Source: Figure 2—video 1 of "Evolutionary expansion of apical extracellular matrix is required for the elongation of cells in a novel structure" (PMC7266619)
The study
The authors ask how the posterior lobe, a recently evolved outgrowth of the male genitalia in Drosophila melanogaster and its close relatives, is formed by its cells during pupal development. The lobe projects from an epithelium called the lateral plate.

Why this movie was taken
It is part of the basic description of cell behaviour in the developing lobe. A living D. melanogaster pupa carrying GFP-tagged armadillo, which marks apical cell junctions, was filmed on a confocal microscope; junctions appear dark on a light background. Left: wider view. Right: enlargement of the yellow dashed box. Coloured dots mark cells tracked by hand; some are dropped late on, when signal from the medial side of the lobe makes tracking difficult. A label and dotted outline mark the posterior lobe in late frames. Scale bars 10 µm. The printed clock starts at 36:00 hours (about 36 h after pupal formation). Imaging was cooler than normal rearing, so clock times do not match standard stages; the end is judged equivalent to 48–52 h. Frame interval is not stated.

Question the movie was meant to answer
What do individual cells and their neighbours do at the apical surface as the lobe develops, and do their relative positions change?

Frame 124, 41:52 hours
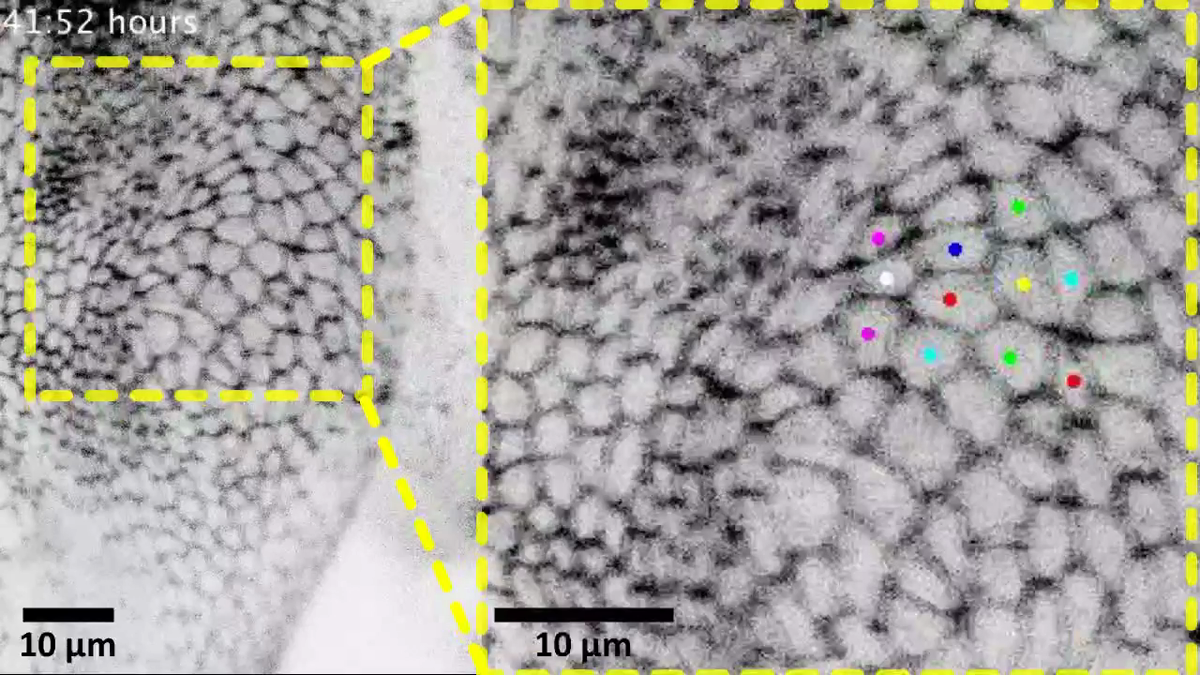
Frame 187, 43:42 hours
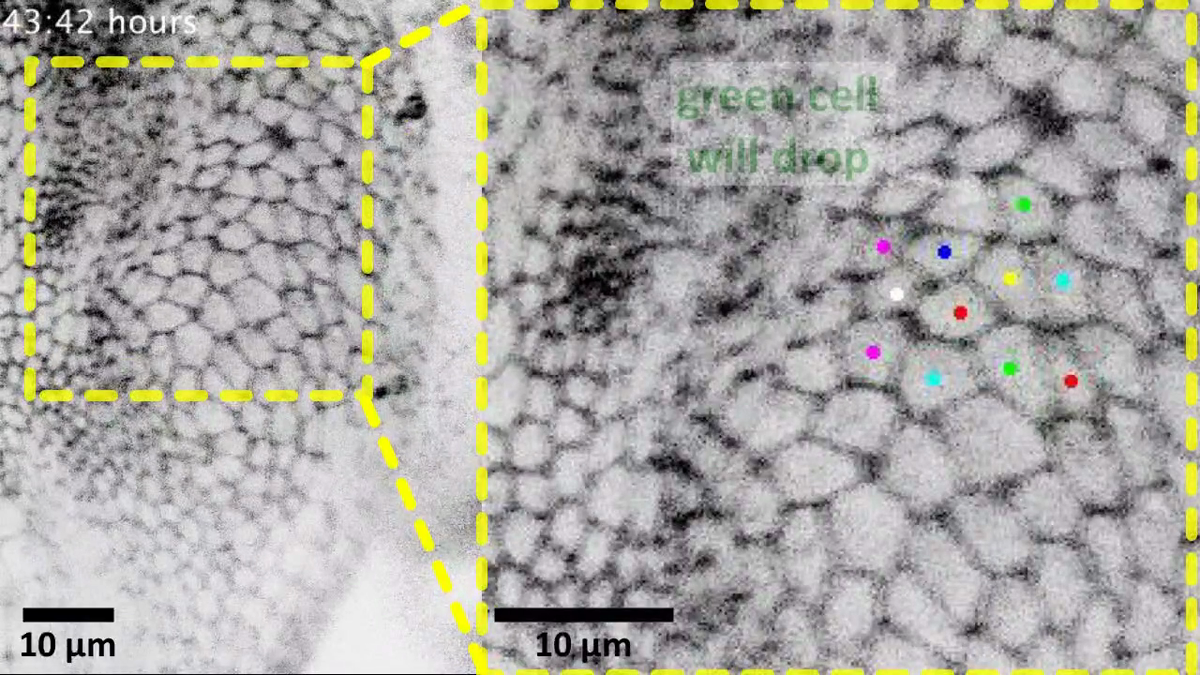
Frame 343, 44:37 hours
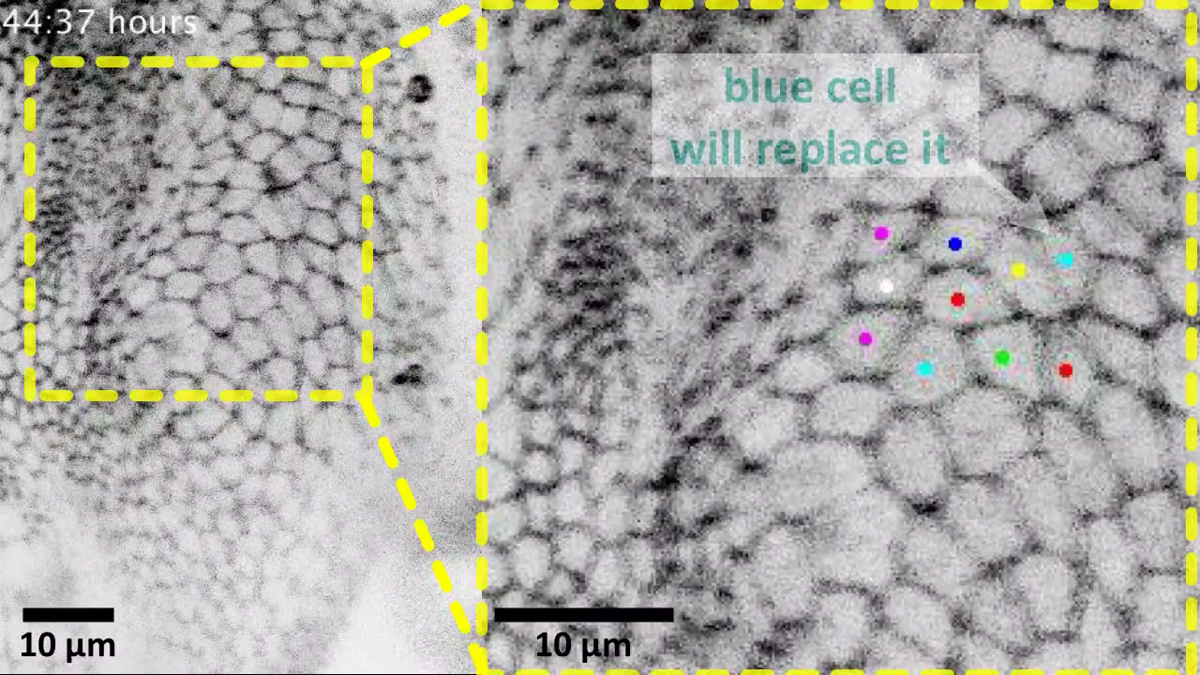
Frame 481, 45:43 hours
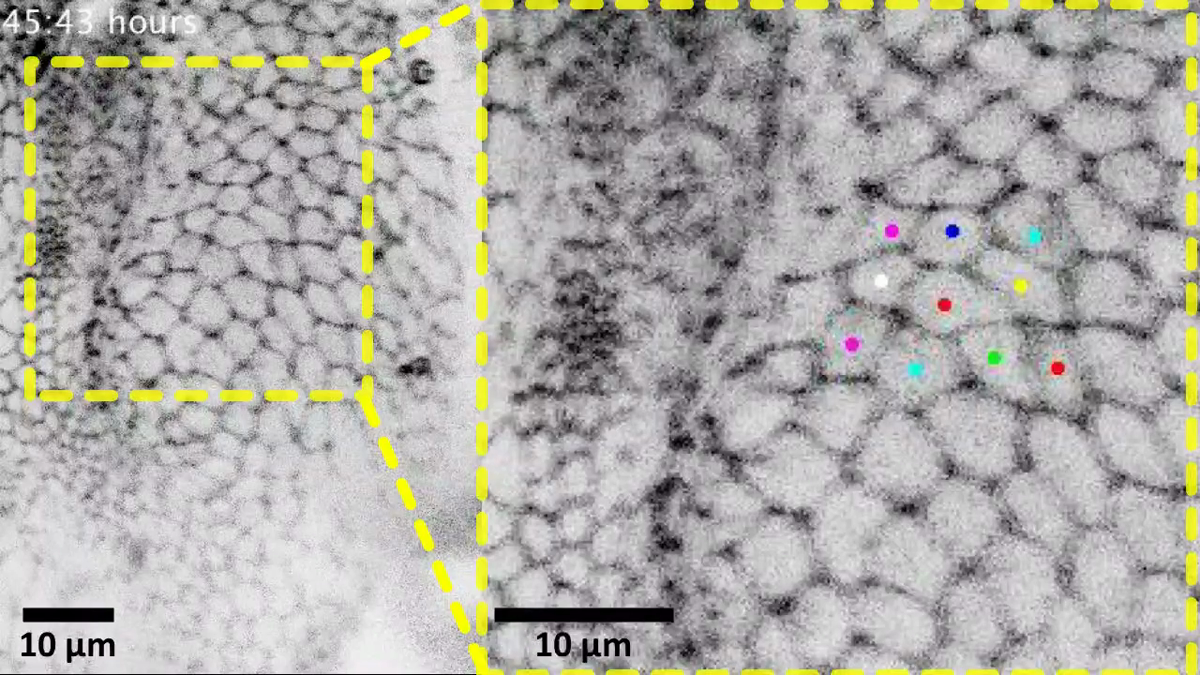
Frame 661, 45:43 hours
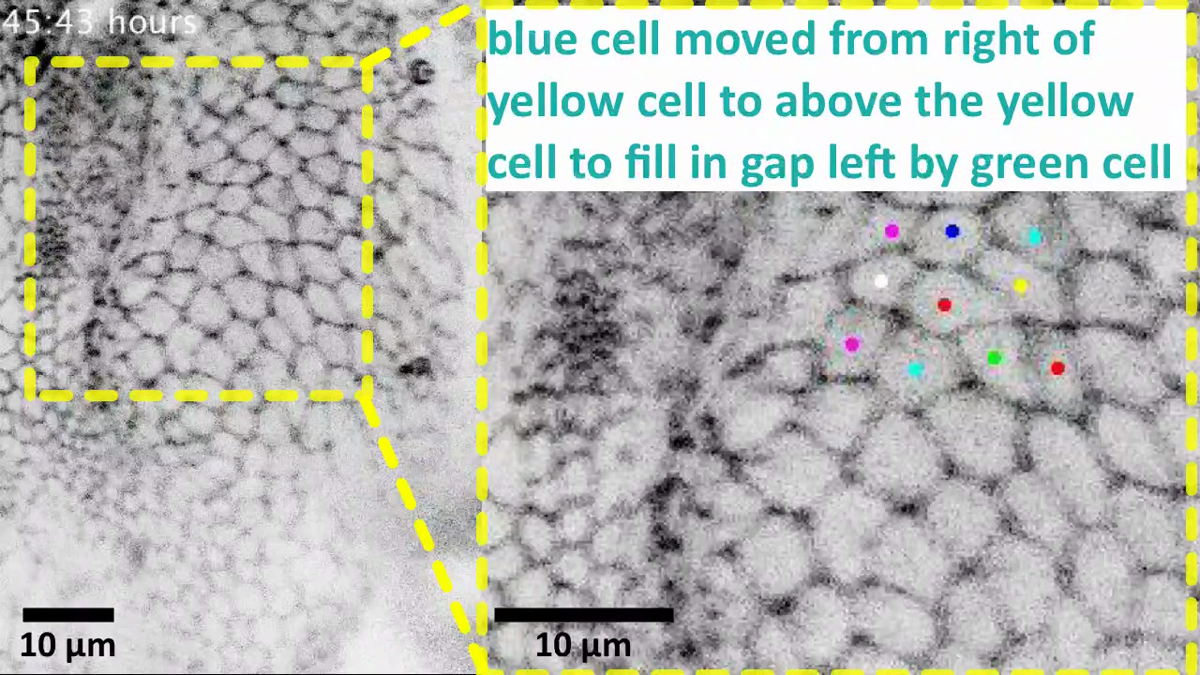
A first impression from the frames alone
A local, timed burst of cell loss precedes relief. Frames: five apices shrink to dense Armadillo knots and are replaced by junctions between about 41:30 and 47:00. Four of the five (three untracked cells plus tracked upper green) lie on the upper green/blue side of the patch, and the fifth borders lower green and outer red. No comparable loss was clear on the lobe surface after the cleft opened. Known: delamination in other fly epithelia can relieve crowding or remove dying cells. Inference: a programmed or mechanical thinning may come just before lobe outgrowth, or each loss may make the next neighbour more likely to leave. The background mentions no cell loss; only one case is annotated in the movie.

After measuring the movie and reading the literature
Five cells leave the forming fly lobe
In one living fly pupa, five of roughly 50 readable cells on the surface that becomes the genital lobe shrink to a dark point and disappear within about five hours; the film's makers already describe such removals, and one film cannot show that the burst or its location is special.

The posterior lobe grows from a flat sheet of cells on the male genitalia. The question was whether a timed, local burst of cell loss comes just before the sheet rises. The decisive tests (more pupae, depth, a death reporter, blocking cell loss, a non-lobed species) cannot be run on this material, so the burst and its role stay unproven.

The losses themselves are real: 5 of 5 proposed cells, among about 50 readable ones, in one pupa. With the padded video reduced to one image per 11 minutes, I followed each. The apical outline shrinks, becomes a dense knot or dark junction, and is replaced by contacts between former neighbours. Knots run from 41:41 to 46:49. Four lie around the tracked upper green and blue cells, one below lower green and outer red. Neighbours stay sharp meanwhile, so a focus change is unlikely.

Burst and local are weaker. By eye, no other loss was clear, including after 47:11. But one cell near the upper edge constricts at about 49 h and cannot be followed past the drawn box; the early medial region is too dense to score; and my automatic tracker clearly found only 2 of 5 known events, so it cannot support a negative. If losses were equally likely per cell and time, five would fall this close together about 2-3% of the time, or 8-10% with one later event. Spatial clustering is suggestive: P 0.07-0.11 by distance, 0.04 for four of five in the upper third, a split made after seeing them. These numbers lean toward a burst, but the window was chosen after the fact.

Crowding relief does not fit simply. Median apical area rises about threefold and was rising before the first loss, although it dips at 41:52. Local or basal crowding is untested. Losses overlap the time when the lobe edge becomes visible, so order does not show cause. Death, live delamination and direction of exit cannot be told apart with a junction marker.

The paper already says that rearrangements were few and usually followed removal of a cell from the apical surface, and labels one case. I found no count, map or timing there. Figure 2 shows the lateral plate thinning slightly, which does not test cell loss. The two other movies opened are single time points. Clustered, timed elimination is known in other pupal fly epithelia; I found none described for this lobe.

What is left as new is four further removals and their timing in one animal.

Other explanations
1. Real stage-limited, local programme or mechanically triggered thinning around outgrowth: about 20%, including crowding relief (about 5%). For: 5 losses in 5.1 h, 4 of 5 in the upper third, none clear afterwards. Against: n=1 pupa, weak statistics; no measured link to outgrowth; losses overlap the appearance of the lobe edge (dark line from about 45:10-45:43) rather than all preceding it. Against crowding: median apical area rose before the first loss (6.6 to 11.3 um2) and through most of the movie; for crowding: a dip to 9.9 um2 at 41:52, at the first loss. Local or basal crowding not excluded.
2. Each loss makes a neighbour leave: about 5%. For: A, C, D and E lie close together. Against: spatial P 0.07-0.11; four events cannot separate this from a shared region; adjacency judged by eye.
3. Projection or focus artefact (apex dips out of the projected slice): about 7%. Against: progressive constriction, knot or dark junction for 1-4 time points, closure by neighbours while surrounding cells stay sharp. Not excluded without z.
4. Imaging damage: about 3%; no control, but later frames have more cumulative light and no clear losses.

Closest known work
Nearest: PMC7266619 (opened, source): same movie, reports apical cell removal with neighbour rearrangement, one case annotated. What is left as new: four further losses and the 41:41-46:49 timing, without proof that it is special.
PMC11472926 (opened, passages): larval epidermal cells switch from isolated to clustered apoptosis in pupae as ERK protection falls; same idea of clustered timed elimination, but another tissue, cells destined for replacement, and a measured mechanism.
PMC8860846 (opened, passages): review; compaction triggers caspase-dependent extrusion in the pupal notum and ERK pulses in neighbours prevent clusters; also links higher tension to extrusion. Not genitalia.
PMC10323232 (opened, passages): automated detection of extrusions, mainly pupal notum; a method for the test needed here.
PMC10937369 (opened, keyword passages): atlas of male terminalia; no match for lobe cell extrusion or apoptosis.
PMC12132294 (opened, keyword search only): Notch in the posterior lobe; no match.
PMC9233712 and PMC13687027 (not opened; abstracts only): caspase-driven extrusion in the notum, and caspase memory biasing elimination.

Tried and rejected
Opening-based knot detector: keeps ordinary vertices and the dense medial zone, so used only to pick crops. Watershed tracking for disappearing cells: clearly recovered only 2 of 5 known losses, so it cannot support a negative. Dark spot near the blue cell at 53:25-53:47 in the small view: the enlarged view shows the blue cell intact, rejected as a loss. Dark vertex at (1077,315), 44:48-45:10: a junction between persisting cells, rejected. Dark body right of the plate: outside the sheet in the small view, not counted.

